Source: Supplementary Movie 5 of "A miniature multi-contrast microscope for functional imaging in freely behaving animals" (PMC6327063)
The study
The authors build a small microscope combining fluorescence, intrinsic optical signal and laser speckle imaging, and test it on the brains of awake and anaesthetised mice.

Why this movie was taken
It is one of four matching movies of the response to sound, each showing a different signal. An awake, head-fixed female tetO-GCaMPs×CaMKII-tTA mouse is imaged through a cranial window over the left auditory cortex. This movie shows deoxyhemoglobin (dHb), from light absorption under a 680 nm red laser diode (inverted reflectance), as fractional change from the pre-sound baseline (1–3 s of each epoch). Jet colours: dark blue is low, red is high. It is an average of about 30 repeats of a 10 s epoch, with a 300 ms, 4 kHz tone at 3 s. Images were taken at about 15 per second, resampled to 10 ms, averaged over a sliding 1 s window (usable range 1–10 s) and smoothed in space. Playback is at 1x speed. No clock or scale bar is visible in the frames supplied; the microscope's full field is 3 × 3 mm.

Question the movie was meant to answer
Does the deoxyhemoglobin signal change around the sound, and if so when, where and in which direction?

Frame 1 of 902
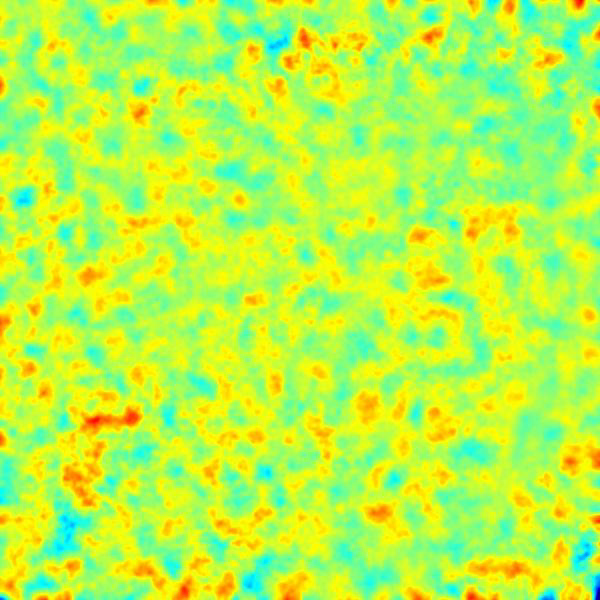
The auditory cortex is at rest, about two seconds before the tone if the first frame marks 1 s into the epoch. Beneath the window, excitatory neurons work alongside inhibitory neurons and astrocytes, fed by arterioles and capillaries and drained by venules. Neurons pay for synaptic transmission and ion pumping with oxygen unloaded from hemoglobin, so deoxyhemoglobin reflects the balance between oxygen use, blood flow and blood volume. It absorbs 680 nm light far more strongly than oxyhemoglobin, hence the inverted reflectance signal.

In other sensory cortex, activity dilates arterioles within about a second, and the inflow outpaces oxygen use, washing deoxyhemoglobin out of capillaries and veins. A small early rise sometimes comes first. The 4 kHz tone tests whether either happens here, probably strongest near cortex tuned to that frequency.

For now, oxygen supply and demand look balanced: most tissue sits close to, and slightly below, its resting mean (which lies a little above the middle of the display range), with small scattered patches of both signs and no coherent territory. That is expected, since this moment helps define the baseline. A few stronger patches, one short and elongated, might reflect spontaneous vessel fluctuations, but residual brain motion or noise could produce them too, so they cannot yet be called vascular.

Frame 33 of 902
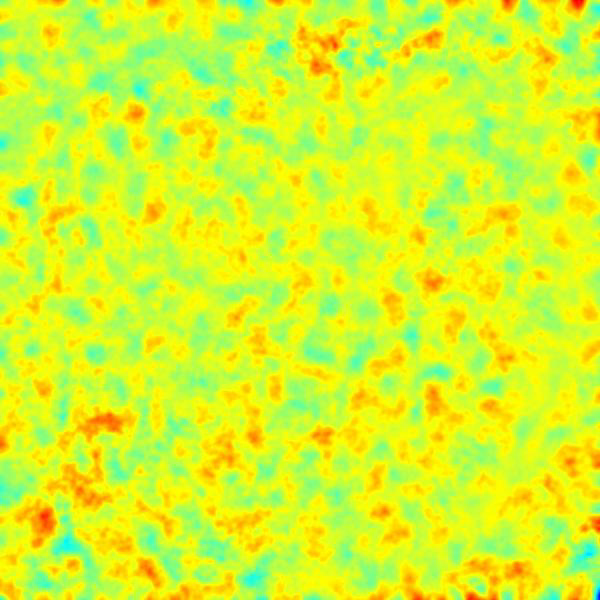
The cortex is still waiting for the tone, about 1.7 s away if the first frame is 1 s into the epoch, and its oxygen balance shifts only slightly. Deoxyhemoglobin edges up across the whole window: many low patches fade and tissue moves from just below to just above its resting mean. The rise is nearly twice as large along one side margin as in the interior, but no compact territory leads. So diffuse a rise does not look like neurons in one frequency region raising their oxygen use. It could be a slow swing in blood volume or oxygenation, such as arteriole tone drifting, but a small change in illumination would look the same, and the stronger margin hints that this edge exaggerates whatever the cortex does.

The short elongated patch weakens but stays put, while a compact high patch grows near it, beside a shrinking low one. Neighbouring patches of opposite sign may mark a vessel edge shifting with slight brain motion. Their persistence is weak evidence for a vessel, because the 1 s averaging makes these moments share most of their data.

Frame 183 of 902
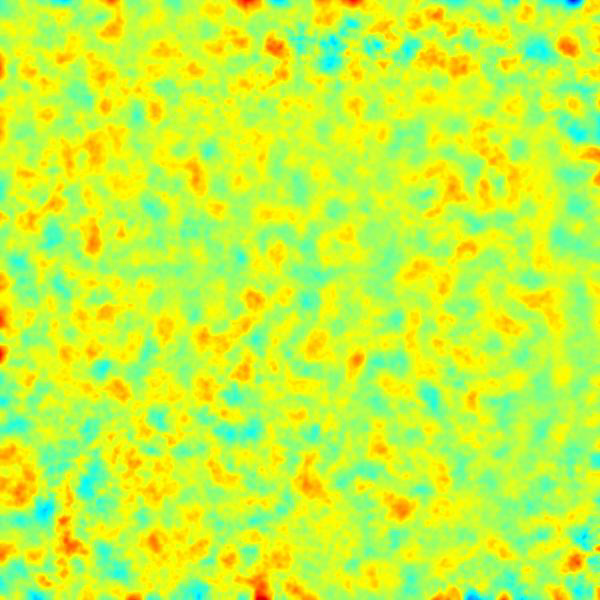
The auditory cortex reaches the last fifth of a second before the tone, if the first frame marks 1 s, after a small spontaneous swing in its oxygen balance. Deoxyhemoglobin crests about 1.3 s before the tone, sinks to a shallow low about 0.4 s before it, and has just begun to climb again, always staying close to baseline. With no tone yet, this is probably slow drift in arteriole tone or light, and it sets the size that a sound response must beat. The swing is about twice as large along one side margin as in the interior. Nothing suggests anticipation of the tone.

Other changes are local. Near one corner of the window, the compact high patch turns low while its low neighbour turns high, and a high cluster near the opposite edge also reverses. Because these frames no longer share averaged data, strong fluctuation at the same sites suggests fixed structures, probably surface vessels changing calibre or oxygenation, or vessel edges displaced by brain motion. The paired opposite signs favour motion, though reversal is partly expected when each site is compared with its own 1–3 s mean. The short elongated patch has gone, so it was probably a passing fluctuation.

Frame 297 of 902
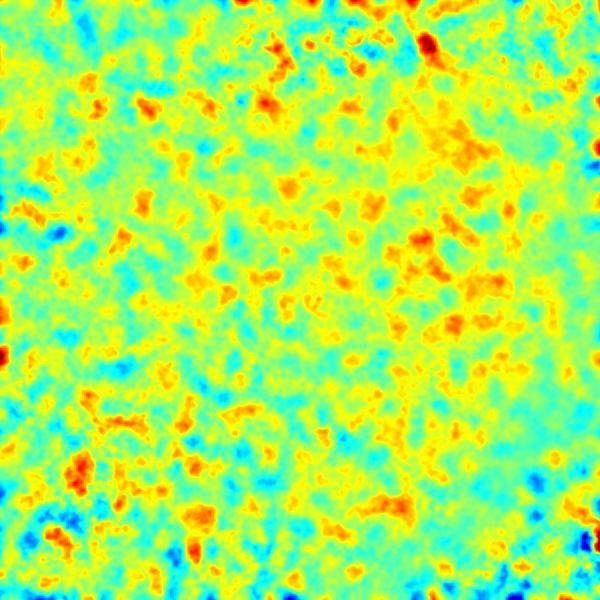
The auditory cortex has now heard the tone, and deoxyhemoglobin starts a broad fall after only a small rise. The rise is widest roughly 0.3–0.6 s after tone onset, but averaged over the window it is no larger than the spontaneous crest before the tone, and it was already under way before the sound. It is clearest toward one side, in connected, partly branching strands. The companion calcium map, from the same series, shows its strongest tone response on that side, so neurons drawing oxygen before arterioles deliver more blood could contribute. The match is loose, since the greatest rise lies beside the calcium focus rather than on it, and growing blood volume or continuing drift could do the same.

By about 1 s, most tissue has slipped just below baseline, with lows spreading from a corner of that side and across the opposite half, while a band between them stays raised. Incoming oxygenated blood is probably beginning to wash deoxyhemoglobin out. Calcium in the companion map lifts off only after tone onset and peaks near 1.1 s, which suggests that the 1 s average looks backward and delays events by up to half a second.

Strong paired high and low spots near the edges grow too, perhaps from a sound-evoked movement.

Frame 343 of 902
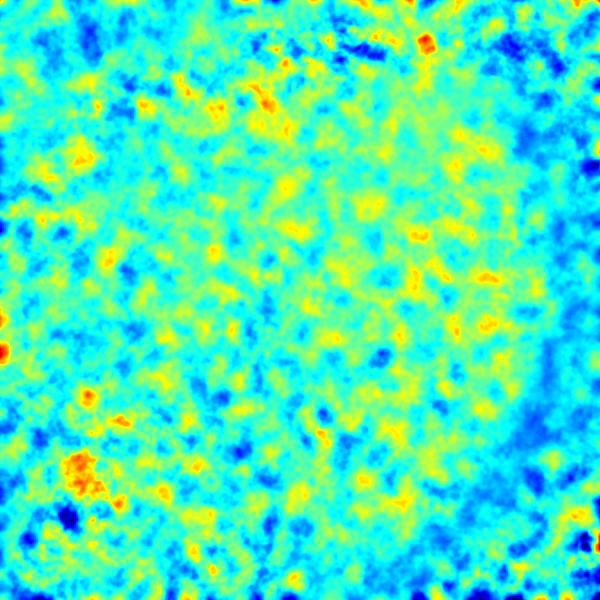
Incoming oxygenated blood now outpaces oxygen use across the window. Between about 1.0 and 1.4 s after tone onset, if the first frame marks 1 s, deoxyhemoglobin falls steeply almost everywhere. About 95% of tissue drops below baseline, by roughly three times the whole pre-tone swing, and the raised band and strands fade to scattered patches.

This fits functional hyperemia: active neurons and astrocytes probably signal arterioles to relax, and the extra flow flushes deoxyhemoglobin from capillaries into veins. The companion flow map is near its peak at this time. The fall is deepest along a continuous curved strip beside one edge, which grows from the corner lows. In the companion blood-volume map, the responding cortex ends along this same curve, and the strip lies at and just outside that boundary. It is therefore probably the window margin, where light path or brain position exaggerates the signal, rather than a draining vein or the best-supplied cortex.

No frequency-tuned focus stands out, so the wide fall may include an arousal-related or systemic flow change, or an illumination shift. One high patch near the opposite corner persists while its low neighbour deepens, so local motion probably still contributes there.

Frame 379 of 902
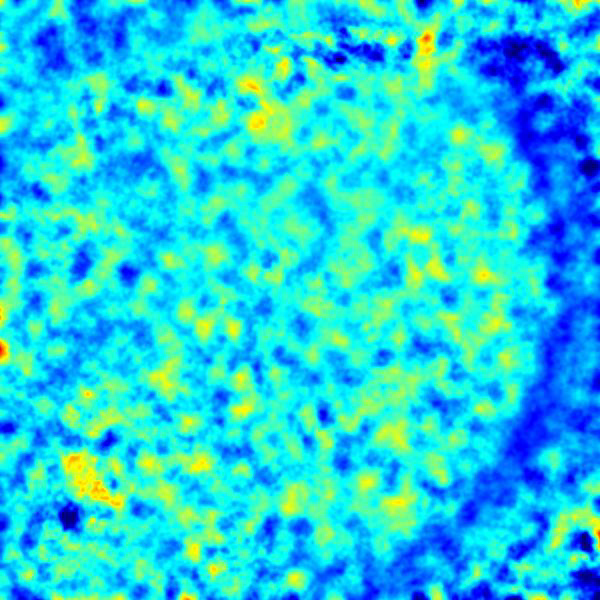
Functional hyperemia strengthens here: the auditory cortex probably receives more oxygen than its neurons consume, so deoxyhemoglobin keeps falling from about 1.4 to 1.8 s after tone onset. Nearly all tissue is now well below baseline, by almost five times the pre-tone swing, and many remaining raised patches fade. In the companion blood-volume map, hemoglobin in this cortex is still increasing. Deoxyhemoglobin falling while total blood rises points to fresh oxygenated blood replacing it, not to vessels emptying.

The curved strip falls most, deepening steadily and widening slightly, especially at the corner where it began. Its depth keeps a nearly constant ratio to the interior, as though the window margin amplifies the tissue response. A draining vein could also fall more than tissue, but the strip's course follows the boundary of the responding cortex, where the companion map shows no comparable vessel filling.

Near the centre, faint low strands emerge, perhaps small veins clearing, though they barely exceed the surrounding mottling. The fall remains broad rather than focal, so it does not locate the 4 kHz-tuned neurons. The persistent high patch near the opposite corner weakens, while its low neighbour remains, so that local artefact has not fully resolved.

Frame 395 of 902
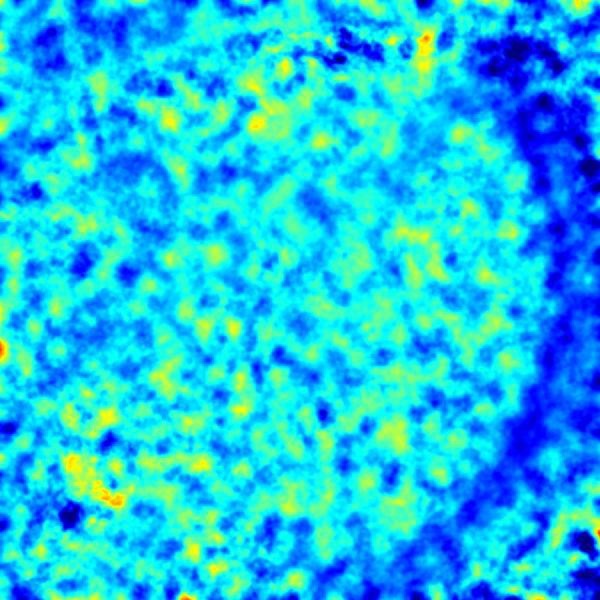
Oxygen delivery probably still exceeds consumption, and washout continues only slightly between about 1.8 and 1.9 s after tone onset. Deoxyhemoglobin slips a little further in the curved strip, and several small raised patches in the tissue beside it fade. Near the corner where the strip began, a shallow low extends inward into neighbouring cortex.

The companion calcium map shows a thin vessel-like line running inward from this corner along much the same path, so the new low may follow a surface vessel filling with better-oxygenated blood. Light scattered from the window margin, or an uneven light change there, could also produce it. The faint central strands do not become clearer or more continuous, which weakens the idea that they are small veins clearing.

The fall has not visibly reversed, but its peak cannot be placed: with 1 s averaging, these moments share over 80% of their data. There is still no compact focus matching 4 kHz-tuned cortex, and the paired high and low patches near the opposite corner persist.

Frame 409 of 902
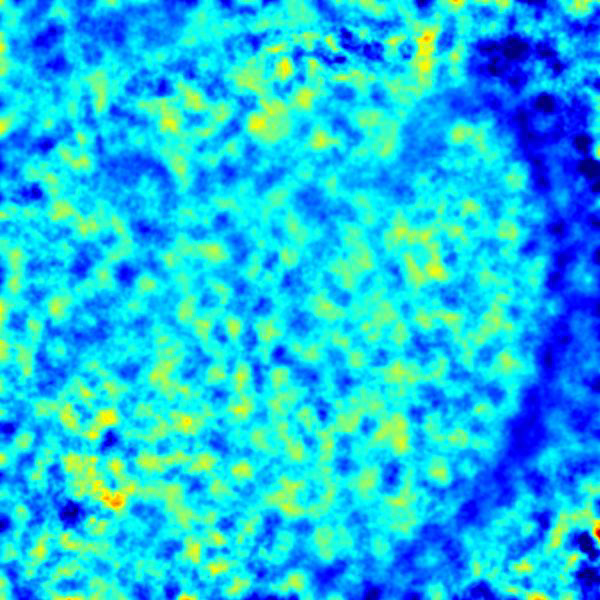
Oxygen delivery probably still exceeds use about 2.1 s after tone onset, but the broad washout has levelled off. Virtually all tissue stays well below baseline, with small ups and downs, and the curved strip deepens only slightly.

The clearest directional change is the shallow low entering cortex from the strip's corner. It deepens gradually and becomes a smoother, curved, tapering band. Its course closely follows the vessel-like line in the companion calcium map, which makes a surface vessel more likely than diffuse scatter. If it is a vein, its blood would be leaving capillaries better oxygenated than before the tone.

That does not make the strip a vein too: the band meets it where the vessel reaches the edge of the responding cortex, and the strip itself traces that edge. The band's late appearance may only mean that its weaker signal took longer to rise above the mottling, and a spreading illumination change is not excluded. Heavy averaging overlap means the levelling could be a brief pause rather than the peak.

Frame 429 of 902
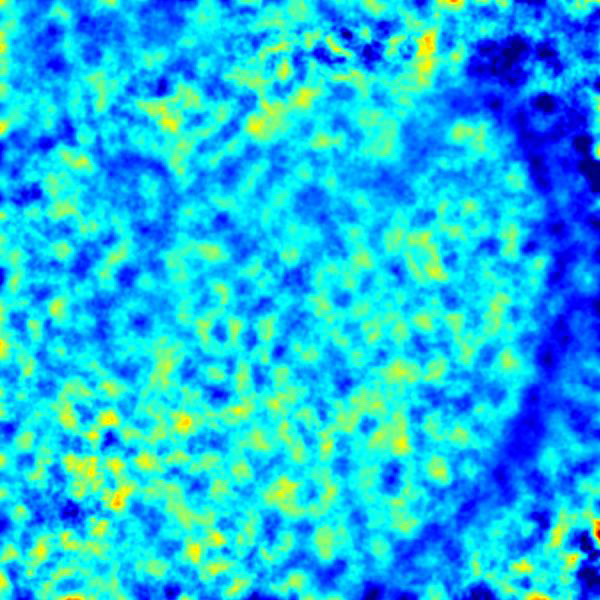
The cortex holds its oxygen surplus rather than building it. From about 2.1 to 2.3 s after tone onset, deoxyhemoglobin stays far below baseline across the tissue, by about five times the pre-tone swing, and lowest in the curved strip, so extra inflow probably still roughly balances what neurons consume. With little net change since about 1.9 s, the response is probably near its plateau, although the shared averaging window would hide a slow turn. In awake rat somatosensory cortex, deoxyhemoglobin first bottoms at about 2.7 s after stimulation begins (PMC3556776), so this timing is plausible for a vascular response.

The branch-like band keeps its depth and its path, which leaves a surface vessel the better reading, though it adds nothing new. In the opposite half of the window, a faint low arc becomes a little longer and more hook-shaped, perhaps another small vein carrying better-oxygenated blood, but it barely exceeds the mottling.

No compact focus marks 4 kHz-tuned cortex, and no recovery is visible. The strip's steadiness fits a margin that simply scales the tissue signal; a stable offset in position or light there would also persist.

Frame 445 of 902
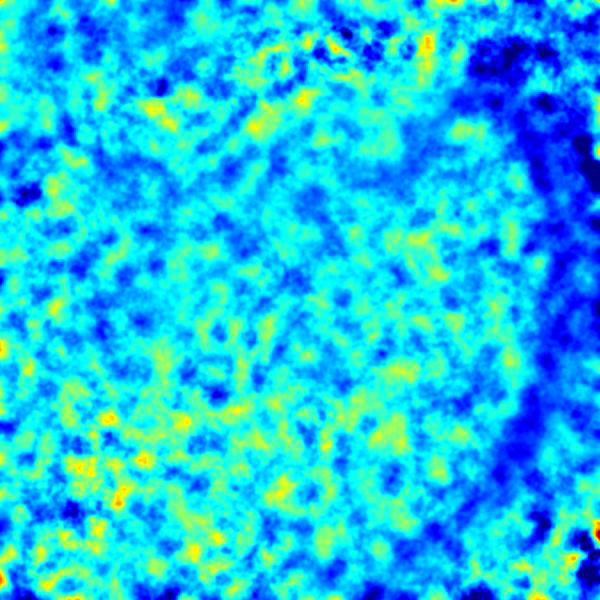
The cortex still appears to receive more oxygen than it uses about 2.4 s after tone onset, and the broad washout stays near its plateau. Nearly all tissue remains far below baseline. The change is very small and slightly upward, so inflow and consumption are in a temporary balance that may just be starting to tip back.

The branch-like band keeps the same depth and curved course where it leaves the strip's corner. Its stability keeps a surface vessel plausible, though a fixed light gradient from that corner could follow it too. The strip also begins to ease by a trace, while the low extends slightly farther toward the nearby window edge, where tissue clearing and margin effects are hard to separate.

The hook-shaped arc in the opposite half loses its outline and merges into diffuse mottling, so the earlier suggestion that it was a small vein now looks doubtful. Tissue still shows no compact focus for 4 kHz.

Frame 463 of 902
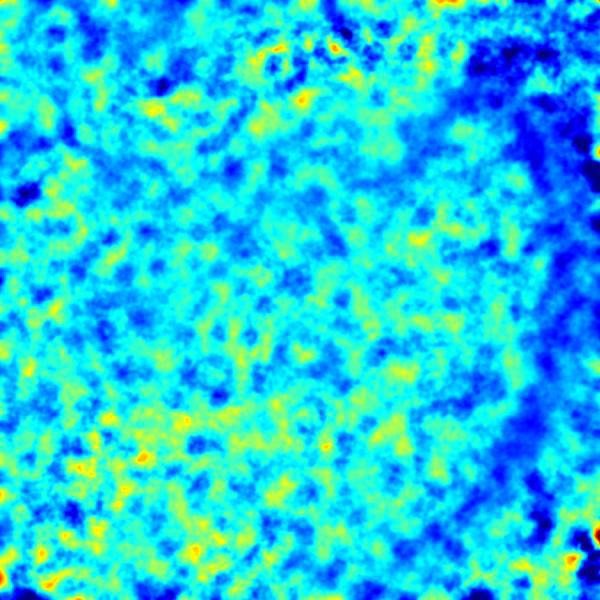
The oxygen surplus starts to shrink here, between about 2.4 and 2.6 s after tone onset. Deoxyhemoglobin climbs gradually in the curved strip, whose middle and lower stretches become shallower and more broken. The tissue away from the strip also eases upward, a little sooner than the tissue near it, but essentially everywhere is still well below baseline. In awake rat somatosensory cortex, the first deoxyhemoglobin minimum comes at a similar time and then partly recovers (PMC3556776). Here, arterioles regaining tone would slow inflow, so blood again gives up more of its oxygen on the way through capillaries.

This places the deepest washout roughly 2 to 2.4 s after tone onset, and the backward-looking 1 s average means the true low was probably earlier. The strip's return makes a permanent offset in light or position less likely, though a transient movement could also relax now. The branch-like band hardly changes, and the deepest lows near the strip's starting corner and the paired spots near the neighbouring corner persist, so they may partly reflect motion. Recovery has begun at most.

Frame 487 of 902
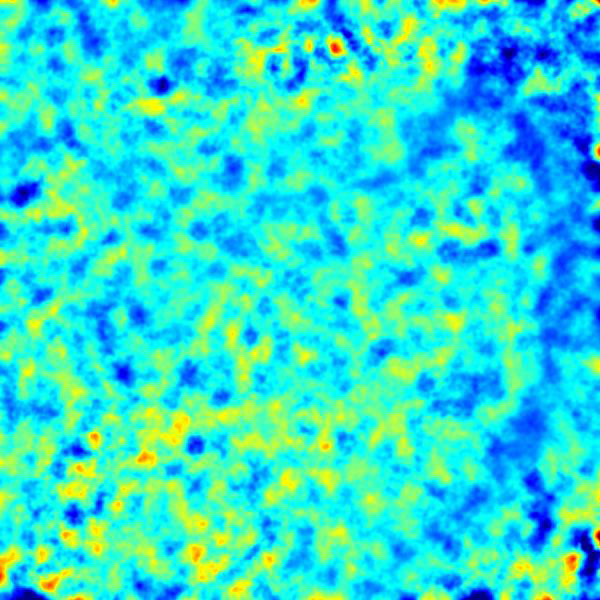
The auditory cortex is now clearly recovering, as its oxygen surplus shrinks between about 2.6 and 2.9 s after tone onset. Deoxyhemoglobin climbs steadily across the window: the curved strip grows shallower along its whole length and its lower end breaks up, and the surrounding tissue rises with it. The recovery is only about a fifth complete, and almost all tissue is still well below baseline. Arterioles are probably regaining tone, so slower inflow lets capillaries unload more of each red cell's oxygen before the blood reaches veins.

Tissue away from the strip is the least depleted, with small patches nearer baseline. The strip is lower because it fell further, not because it is late: it rises in step with the interior. A large vein draining a wide area should lag, so this too favours an amplifying window margin. The branch-like band now begins to fade.

The lows at the strip's starting corner shrink as well, so they are not purely a fixed offset. A compact high spot near the adjoining edge instead strengthens among opposite-signed neighbours, which suggests local motion more than oxygenation. A slow illumination drift could add to the broad rise.

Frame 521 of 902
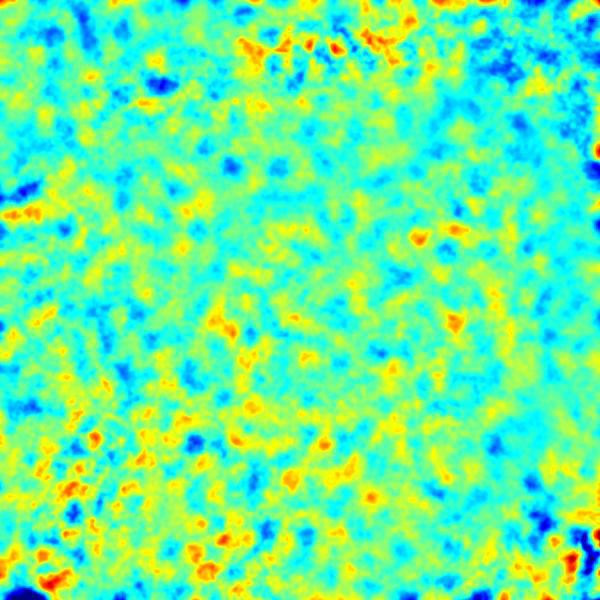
The auditory cortex recovers to about halfway between about 2.9 and 3.2 s after tone onset, as oxygen delivery falls back toward what its cells consume. Deoxyhemoglobin climbs quickly across the window, yet about nine-tenths of the tissue still lies below baseline, so a clear oxygen surplus remains. The curved strip climbs more than the tissue beside it, so it loses its continuous outline and only shallow fragments remain, as does the branch-like band. The strip reaches its own halfway point at the same moment as the interior, which fits a window margin scaling one shared tissue signal better than a vein refilling late.

A minority of patches rise above baseline, most densely on the side away from the strip. They are scattered and of mixed sign, so they show uneven recovery and noise rather than any excess of deoxyhemoglobin.

Near one edge, the compact high spot gains a chain of raised neighbours, while a low spot at another edge gains a stronger high partner. These local contrasts, probably motion, grow as the broad washout fades, so the two seem partly independent.

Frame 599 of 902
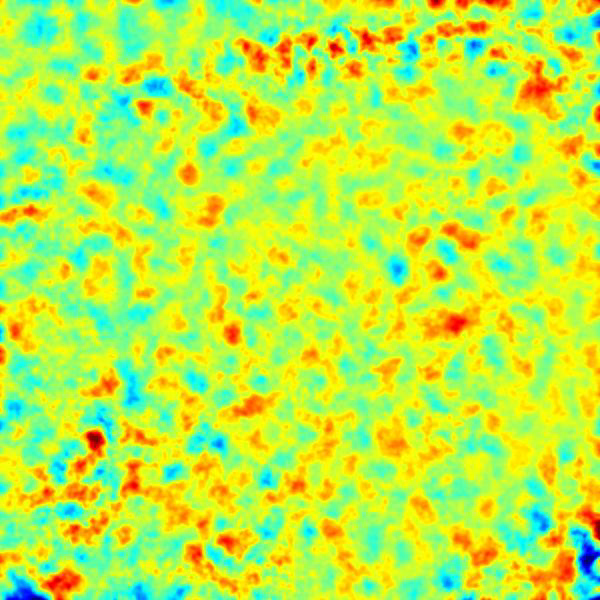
The auditory cortex returns to its resting oxygen balance between about 3.2 and 4.0 s after tone onset. Deoxyhemoglobin climbs across the whole window, faster at first and then slowing, until tissue above and below baseline is nearly equal in extent. The washout has ended: inflow has probably fallen back to match what neurons and astrocytes consume. The slowing near baseline could be the end of the response or a pause, and the map cannot yet show an oxygen deficit.

The curved strip loses its last fragments and rejoins the surrounding tissue, and its starting corner climbs from low to about baseline, with one compact raised patch. Full return rules out a fixed offset there. A slow drift in light or a vasomotion cycle could still produce so uniform a change.

On the side away from the strip, compact high spots intensify but keep low neighbours, so they may be vessel edges shifted by motion. The stubborn low spots at two corners persist, shrunken. No 4 kHz focus appears.

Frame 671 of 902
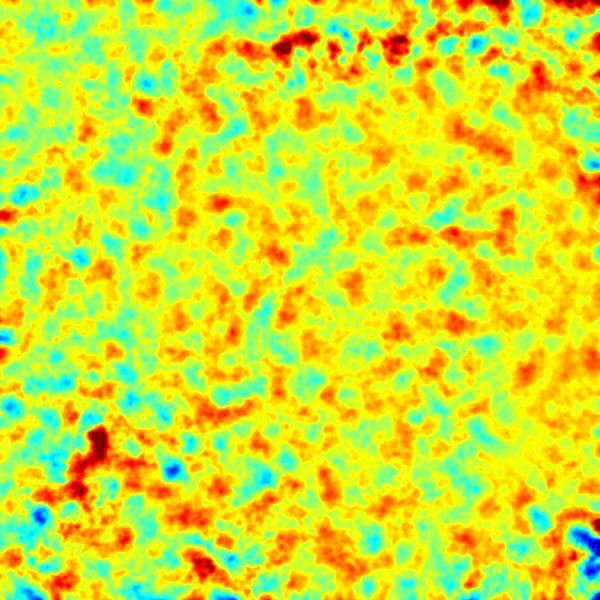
The cortex passes through balance and enters a mild oxygen deficit relative to rest, between about 4.0 and 4.7 s after tone onset. Deoxyhemoglobin pauses near baseline, crosses it at about 4.4 s and then rises again, until about two-thirds of the tissue sits above, most evenly in the half of the window away from a newly connected strand. Venules refilling after the earlier washout, or flow dipping while neurons still restore ion gradients, could cause this. The excess is still no larger than the pre-tone swing, so slow vasomotion or drifting light remains a serious alternative.

The strand forms as a compact high spot lengthens and steadily joins raised patches below it into a curved, partly branching path. A small surface vein holding more deoxygenated blood could look like this, yet neighbouring low spots also deepen, so a shifting vessel edge may contribute. The companion flow map also behaves oddly at this site soon after the tone, which suggests a fixed structure there, and its blood-volume map shows no matching branch of the responding vessels. A second chain of high spots near another edge fuses similarly, while one stubborn corner low shrinks and the other persists. There is still no compact 4 kHz focus.

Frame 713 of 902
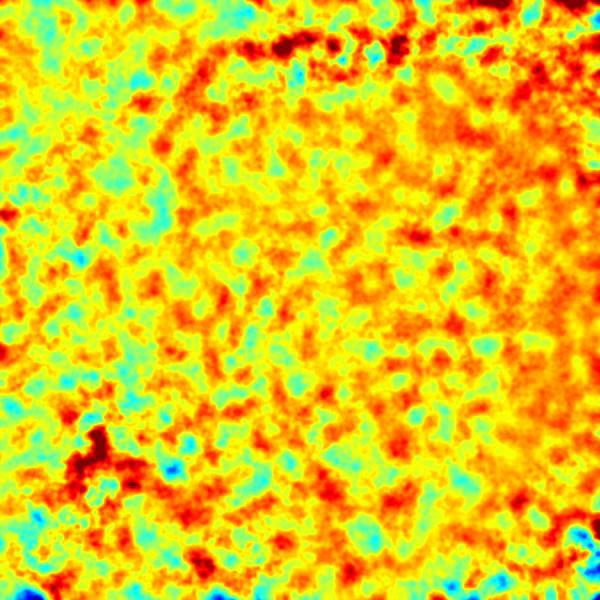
The auditory cortex moves further into its oxygen deficit relative to rest, as deoxyhemoglobin keeps climbing from about 4.7 to 5.1 s after tone onset and now clearly exceeds the pre-tone swing. The rise reaches most tissue but is strongest on the side opposite the strand, where separate raised patches merge into a broad territory. In human fMRI, a similar late signal undershoot follows stimuli, with lingering blood volume and oxygen use both debated as causes (PMC2500218). Vasomotion unlinked to the tone should partly cancel over about 30 repeats, so a tone-locked vascular swing is more likely, though the smooth side-to-side gradient could also be light drifting within each epoch.

The chain near one edge now continues as a long curved line bending into view, and the strand gains a stronger side branch. The line looks vein-like, but no such vessel appears in the companion blood-volume map. It instead follows a curved band, near the upper limit of the responding cortex, that also stands out in the companion flow map, so a margin effect or motion is the better reading. One low spot beside the strand fades while another stays. No compact 4 kHz focus appears.

